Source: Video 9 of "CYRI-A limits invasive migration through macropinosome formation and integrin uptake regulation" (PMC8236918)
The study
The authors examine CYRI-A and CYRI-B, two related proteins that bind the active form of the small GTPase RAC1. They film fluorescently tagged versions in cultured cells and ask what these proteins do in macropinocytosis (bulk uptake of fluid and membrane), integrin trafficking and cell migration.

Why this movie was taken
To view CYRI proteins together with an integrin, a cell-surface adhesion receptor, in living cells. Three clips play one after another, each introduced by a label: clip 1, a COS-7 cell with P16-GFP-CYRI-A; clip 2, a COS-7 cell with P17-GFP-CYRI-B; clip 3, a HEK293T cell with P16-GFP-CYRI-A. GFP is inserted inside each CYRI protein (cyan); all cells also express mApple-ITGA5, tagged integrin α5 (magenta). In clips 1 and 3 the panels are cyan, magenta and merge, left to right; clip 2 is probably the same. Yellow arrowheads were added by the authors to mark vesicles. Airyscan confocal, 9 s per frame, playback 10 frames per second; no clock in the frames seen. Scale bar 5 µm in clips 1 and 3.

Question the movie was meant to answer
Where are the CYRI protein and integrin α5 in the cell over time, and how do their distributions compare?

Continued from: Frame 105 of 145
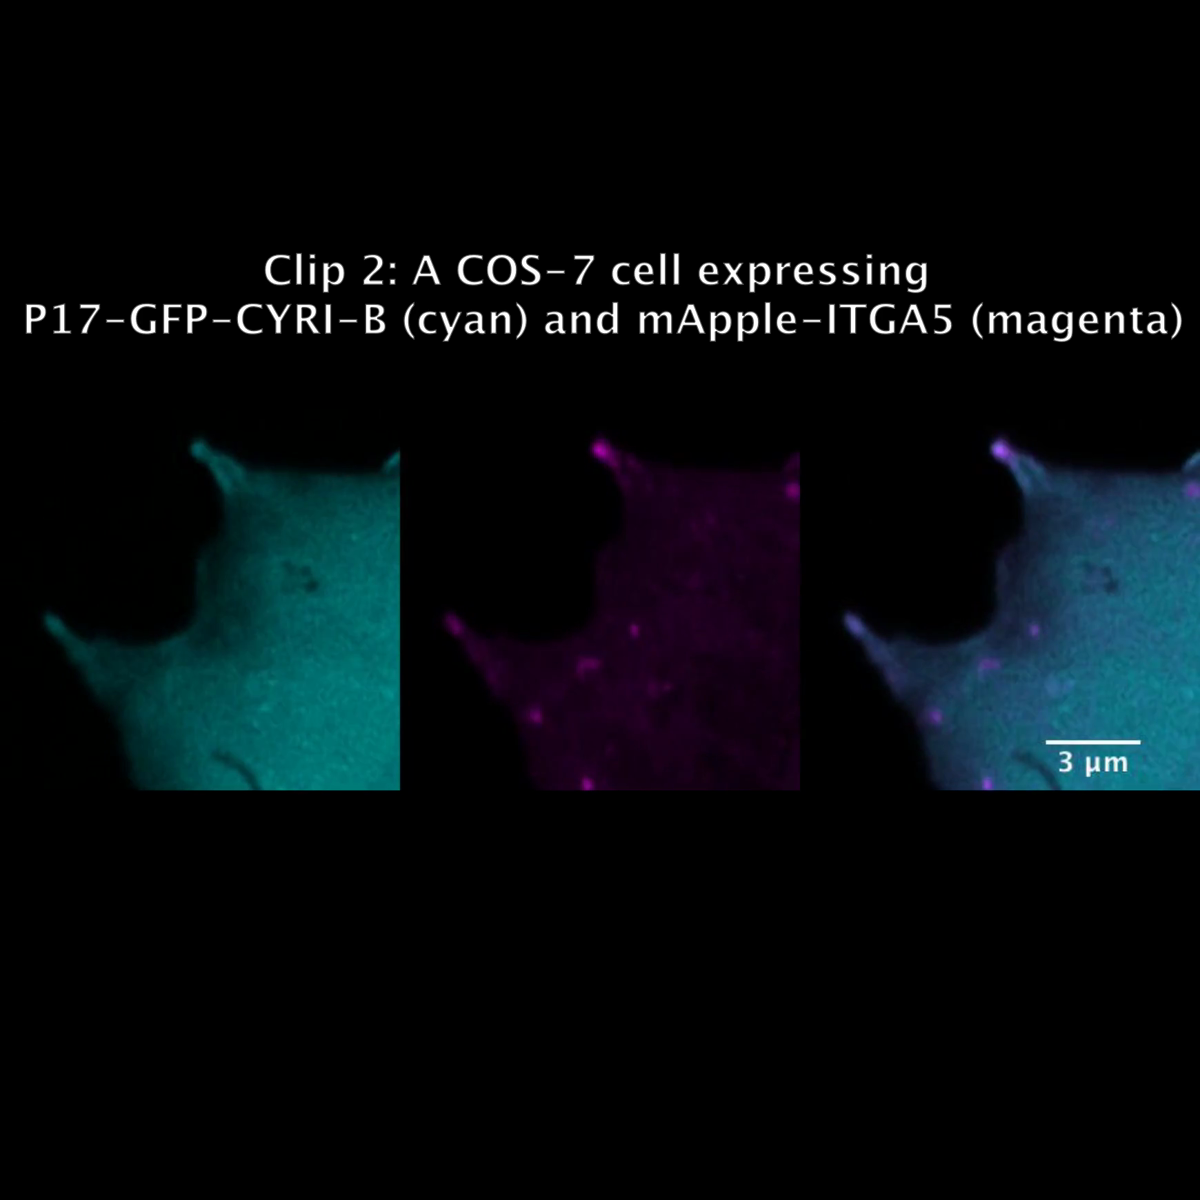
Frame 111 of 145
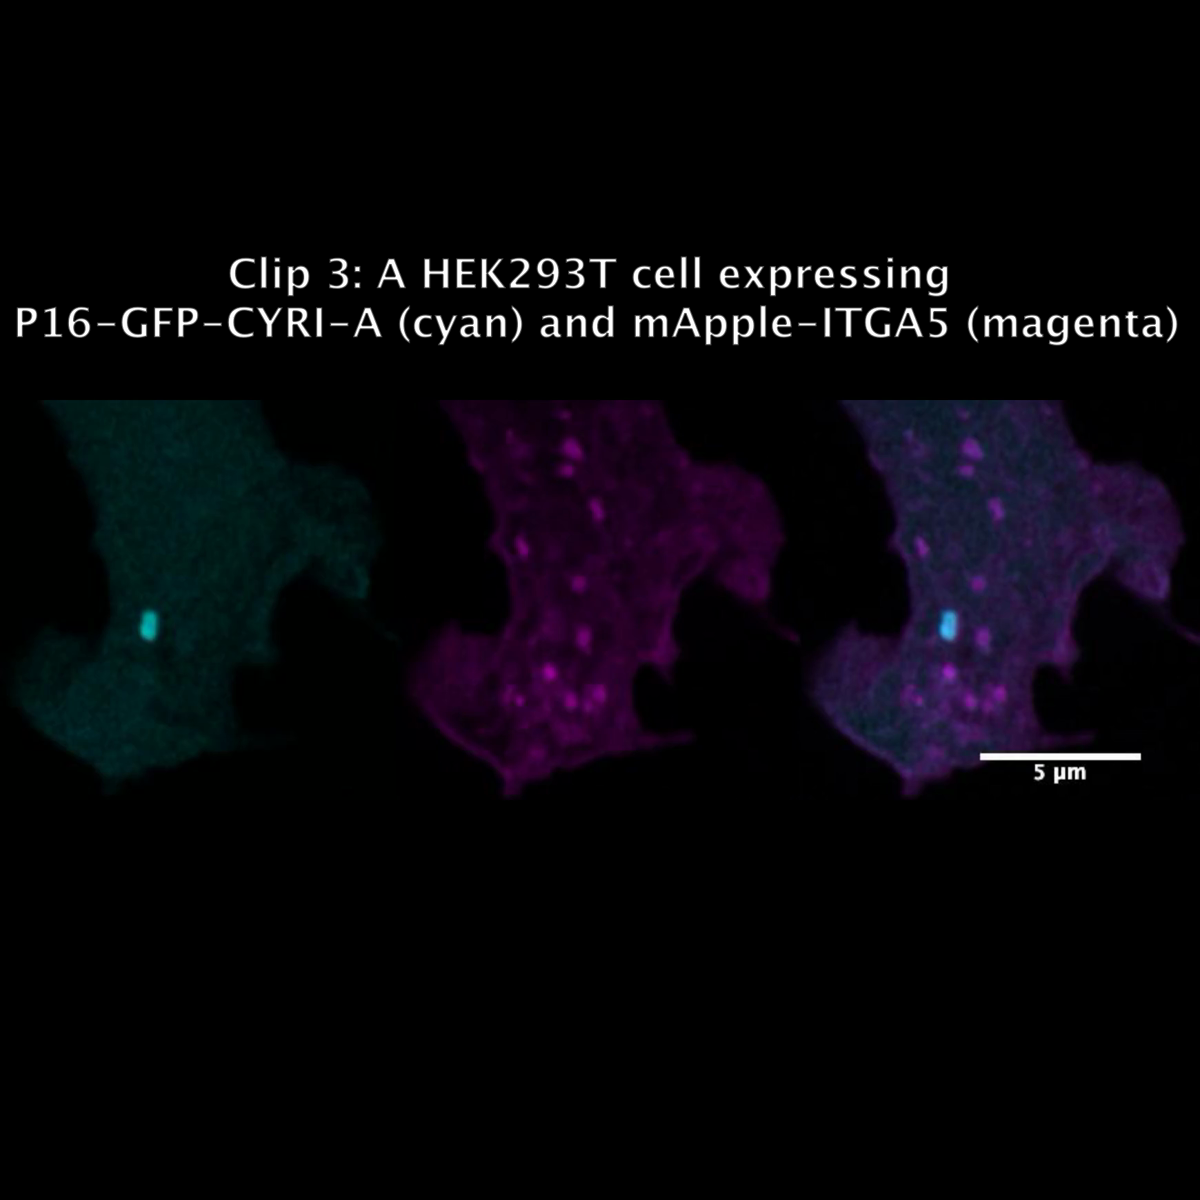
This is a different cell, a HEK293T expressing CYRI-A, so nothing carries over from the CYRI-B clip. It keeps most of its visible integrin α5 in about a dozen compact endosome-like puncta, several clustered toward the lower lobe, with a weaker pool along the plasma membrane. Almost none of these puncta is enriched in CYRI-A, which again fits CYRI-A not staying on most integrin-carrying endosomes.

CYRI-A is instead faint in the cytosol and intensely concentrated in one elongated body, about 0.5 by 0.9 µm, with no comparable integrin accumulation. This could be a young macropinosome or tubule seen in section, but no lumen is resolved, so a protein aggregate is also possible. If its CYRI-A sheds over time, that would favour a membrane compartment.

The cell also spreads two broad, thin lobes, probably lamellipodia. A fold at the corner of one is weakly outlined by both proteins, a possible uptake site, though one frame cannot show internalisation.

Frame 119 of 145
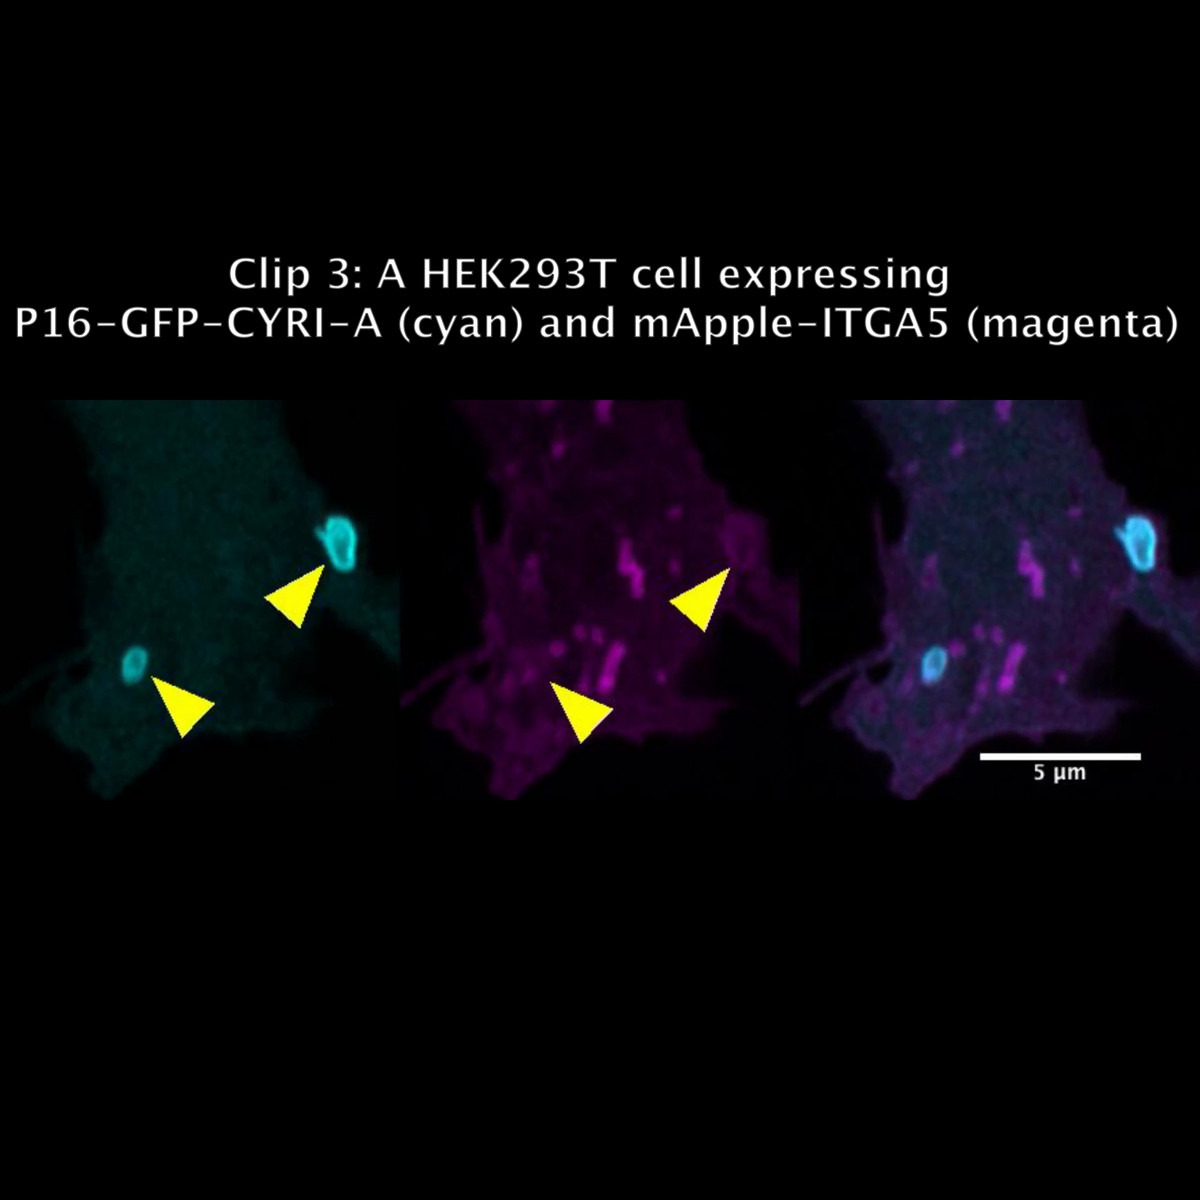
The HEK293T cell is taking up membrane at its edge and loading CYRI-A onto the new compartments. The side lobe narrows to a point with little CYRI-A enrichment at 45 s; by 63 s a CYRI-A-rich folded loop sits there, and 9 s later it is a brighter ring nearly 2 µm long with a small projection. This fits a ruffle or cup closing into a macropinosome, though sealing is not resolved. Integrin α5 outlines it only faintly, so the new membrane carries integrin without concentrating it.

The earlier dense body bends within 9 s and dims by 27 s, making a rigid aggregate less likely. A two-lobed CYRI-A ring then lies nearer the lower lobe, followed by a single, brighter oval by 54–63 s. The lobes may have fused or rounded up, but continuity with the dense body is uncertain. Another CYRI-A-rich body shows briefly in the lower lobe at 36–54 s.

Integrin-rich endosomes form elongated, probably tubular or clustered carriers nearby, and along most of their length they lack CYRI-A. One compact CYRI-A spot, about half a micron wide, is an exception: it stays almost still from 9 to 63 s and touches or overlaps the end of such a carrier in several frames, so the separation between the two pools is strong but not complete.

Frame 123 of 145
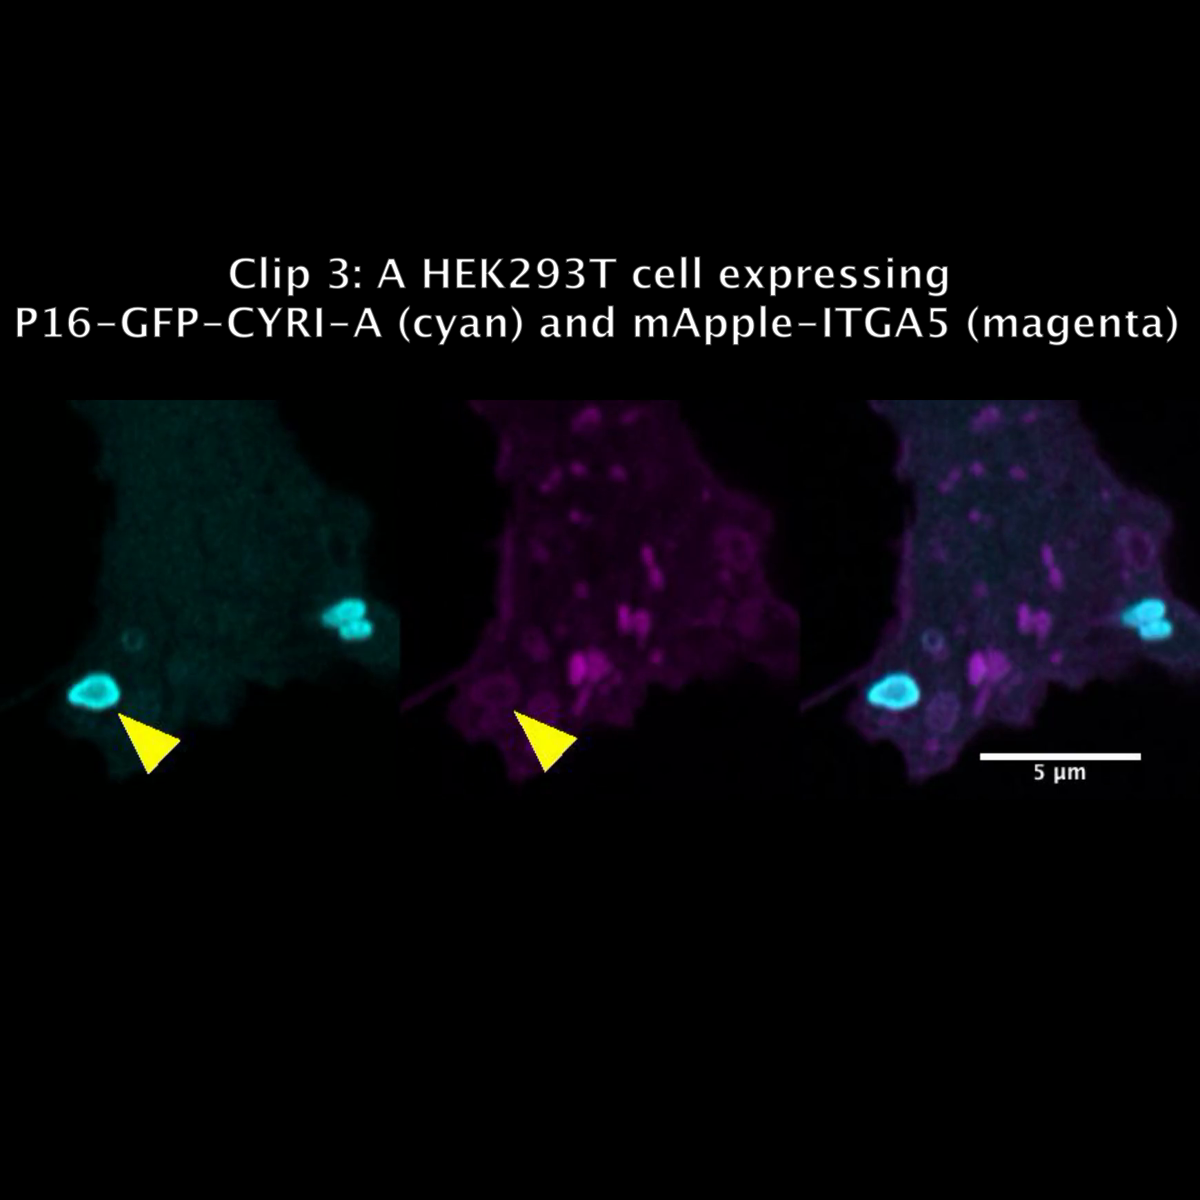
The HEK293T cell runs several uptake compartments on separate timers, loading CYRI-A onto one while stripping it from others. The ring in the side lobe stays bright for 9 s, then drops to a faint outline by 18 s. By 36 s an integrin α5-rimmed vesicle with a dark lumen and no CYRI-A coat lies there, probably the same compartment. The deeper oval elongates, pinches into two lobes by 27 s, then remains only as a faint, small ring, which makes a protein aggregate unlikely.

Meanwhile, a faint ring in the lower lobe gains a strong CYRI-A coat within 9 s and brightens further by 36 s, while its integrin rim stays weak. CYRI-A is therefore recruited mostly after the ring has formed, probably from the cytosol by locally active RAC1. Two CYRI-A-rich bodies also appear below the side lobe, perhaps new folds.

Simultaneous gain and loss argues against bleaching and for local control. The brightest integrin endosomes still lack CYRI-A enrichment.

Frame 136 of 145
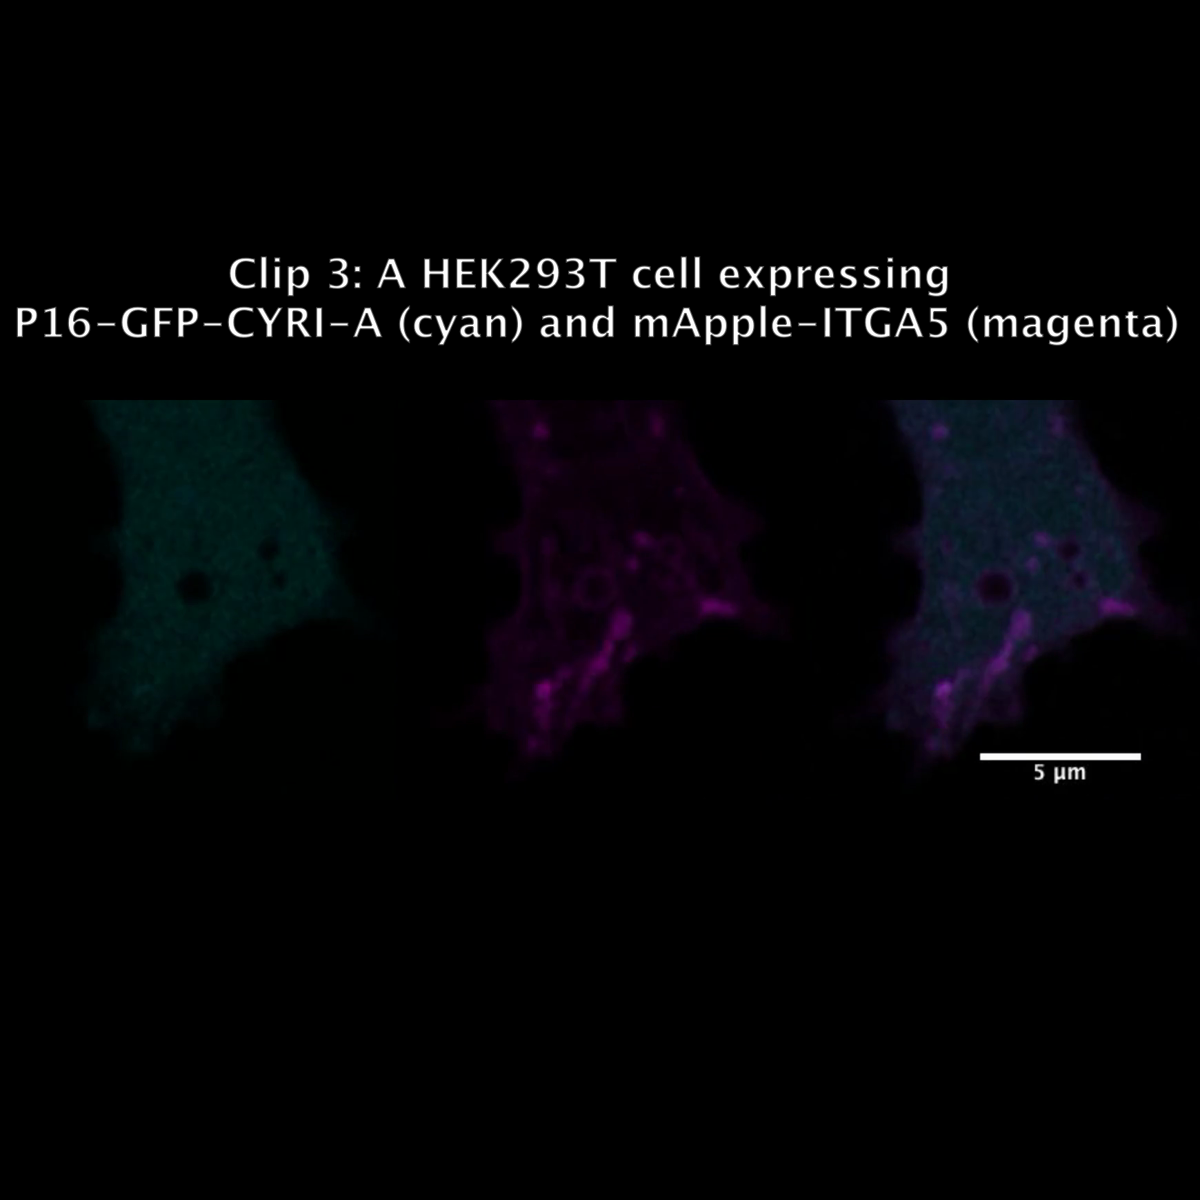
The HEK293T cell runs a last round of uptake and then strips CYRI-A from every compartment, leaving integrin α5-rimmed vesicles. By 18 s the lower-lobe ring has dimmed and extends a CYRI-A-lined tubule about 2.5 µm long, possibly removing membrane or still linked to the surface; by 36 s that coat is gone. A neighbouring CYRI-A-rich loop resolves at 45 s into a small ring with further coated lobes below it. One step later the small ring is an uncoated vesicle, while the lobes form a two-lobed compartment over 2 µm long whose coat doubles in strength. Its coat stays strong to 72 s and drops within 9 s, leaving an irregular vesicle with only faint CYRI-A. This may include the uncoated neighbour, which is no longer separate, but fusion is not resolved. The vesicle rounds to about 1.2 µm with a dark lumen and an integrin rim.

The side-lobe bodies open into faint rings by 36 s, supporting membrane folds; a new CYRI-A-rich band flares at that lobe's edge at 54–63 s and fades by 81 s as the lobe shrinks. Coats thus last tens of seconds and end separately.

Integrin-rich endosomes gather against the rounded vesicle at 99 s, then form a strand about 4 µm long by 117 s, without CYRI-A enrichment. They may exchange or recycle cargo. Again, CYRI-A marks early uptake while integrin persists.

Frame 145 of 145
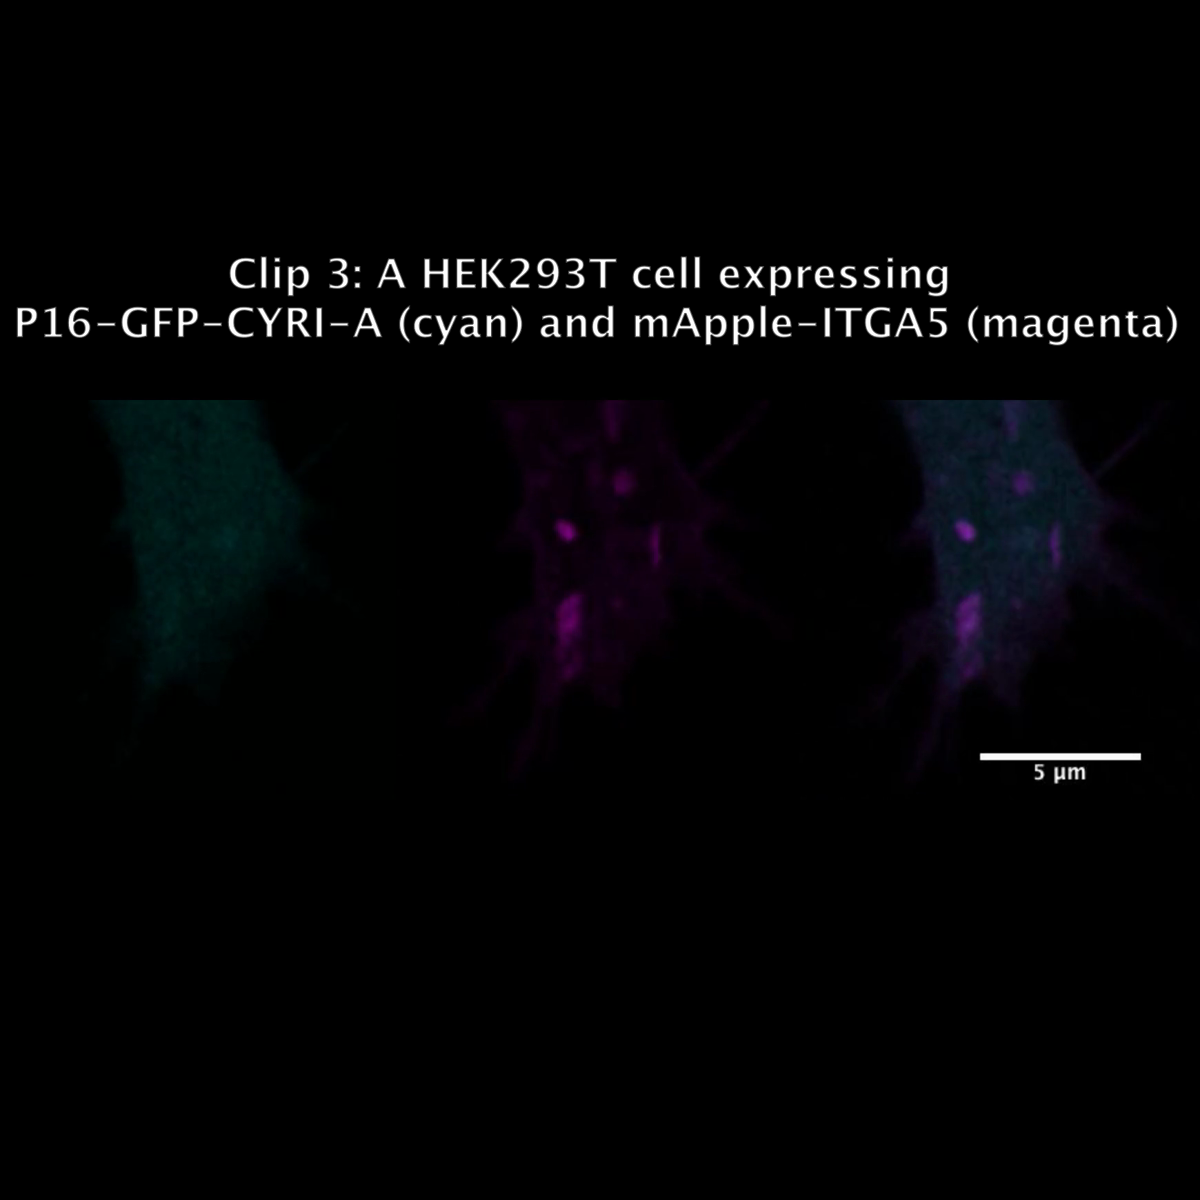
The HEK293T cell clears its finished vesicles inward while its lower margin retracts, and no new CYRI-A-coated membrane appears. The large vesicle, about 1.1 µm across, is a hole in cytosolic CYRI-A that keeps its integrin α5 rim as it travels about 4 µm toward the cell body by 63 s, then leaves view by 81 s, probably through motor transport, perhaps helped by the retreating cortex. Two small neighbouring vesicles, about 0.7 and 0.5 µm wide, are replaced by one of 0.8 µm by 27 s. That is the size expected if they pooled their contents, which supports homotypic fusion, though the merger itself is not resolved.

Integrin-rich carriers break from the long strand into short tubules and puncta. Some touch the vesicles at 27–63 s, possibly exchanging or retrieving integrin, while a cluster remains in the lower lobe. The margin thins and leaves slender, integrin-lined projections, probably retraction fibres, as the area filled by cytosolic CYRI-A drops by about a third.

CYRI-A's even cytosolic distribution shows no selective recruitment. As in clip 1's quiet phase, integrin trafficking continues after CYRI-A's brief association with uptake ends.

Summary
From other work, active RAC1 drives branched actin into ruffles and cups, and CYRI proteins bind and oppose that signal. In the first COS-7 cell, CYRI-A concentrated in an edge patch that became an internal ring by 18 s. CYRI-A had left an older vesicle by 9 s and was faint on the new one by 36 s, while integrin α5 stayed on both rims. The older vesicle then shrank from about 1.8 to 1.0–1.2 µm. A second ruffle folded back and internalised, and its CYRI-A cleared by about 90 s; a quiet phase followed until about 440 s. In the CYRI-B cell, both proteins entered swollen projection tips. Beads followed from one, and a tubule of uncaptured origin kept CYRI-B from about 117 s to about 378 s, then widened and was lost. In the HEK293T cell, a CYRI-A-rich body was present at the start, folds and rings gained CYRI-A from about 36 s, and each lost it separately, the last strong coats by about 190 s, leaving integrin-rimmed vesicles. Reversible binding from the cytosol, probably governed by local RAC1 activity or membrane lipids, would explain this. Sealing was never resolved.

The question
CYRI proteins are mostly cytosolic and concentrate transiently on ruffles, newly internalising membranes and tubules. Integrin α5 occupies the plasma membrane, many of those same uptake membranes, and separate endosomes that almost all lack CYRI enrichment. Overlap is therefore partial and mainly early: CYRI-A leaves within tens of seconds, while integrin remains. The movie answers this clearly for CYRI-A (frames 1–14 and 111–136) and partly for CYRI-B, where the shared tips and tubule appear in frames 56–105 but selective shedding was not clearly seen. It does not show that CYRI controls integrin uptake, because there is no loss-of-function comparison and neither RAC1 activity nor sealing is reported.

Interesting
1. In HEK293T, a faint ring gained its strong CYRI-A coat in the same 9 s step in which another ring lost its own (frames 120–121), and a similar exchange followed at frames 128–129. This suggests that each compartment controls recruitment itself, perhaps through RAC1 or lipids. Confidence is moderate, since focus may contribute. Faster volumetric imaging with RAC1 and phosphoinositide reporters could test it.

2. The CYRI-B tubule kept its coat for over four minutes, much longer than the CYRI-A rings. It may retain active RAC1 or a surface opening; in macrophages, cups that fail to close can become tubules (PMC8203412). The isoforms may also differ, but CYRI-A coats tubules in another cell of this study, so shape alone may matter. Persistence is fairly certain, its cause is not. Co-expressing both isoforms with a membrane-impermeant dye that can be quenched outside the cell would help.

3. Integrin-rich endosomes gathered against a vesicle that had shed CYRI-A, then formed a strand about 4 µm long (frames 123–136). They could retrieve integrin after uptake. Confidence is low, because contact is not exchange. Photoactivating integrin on the vesicle, alongside RAB or retromer markers, would test transfer.

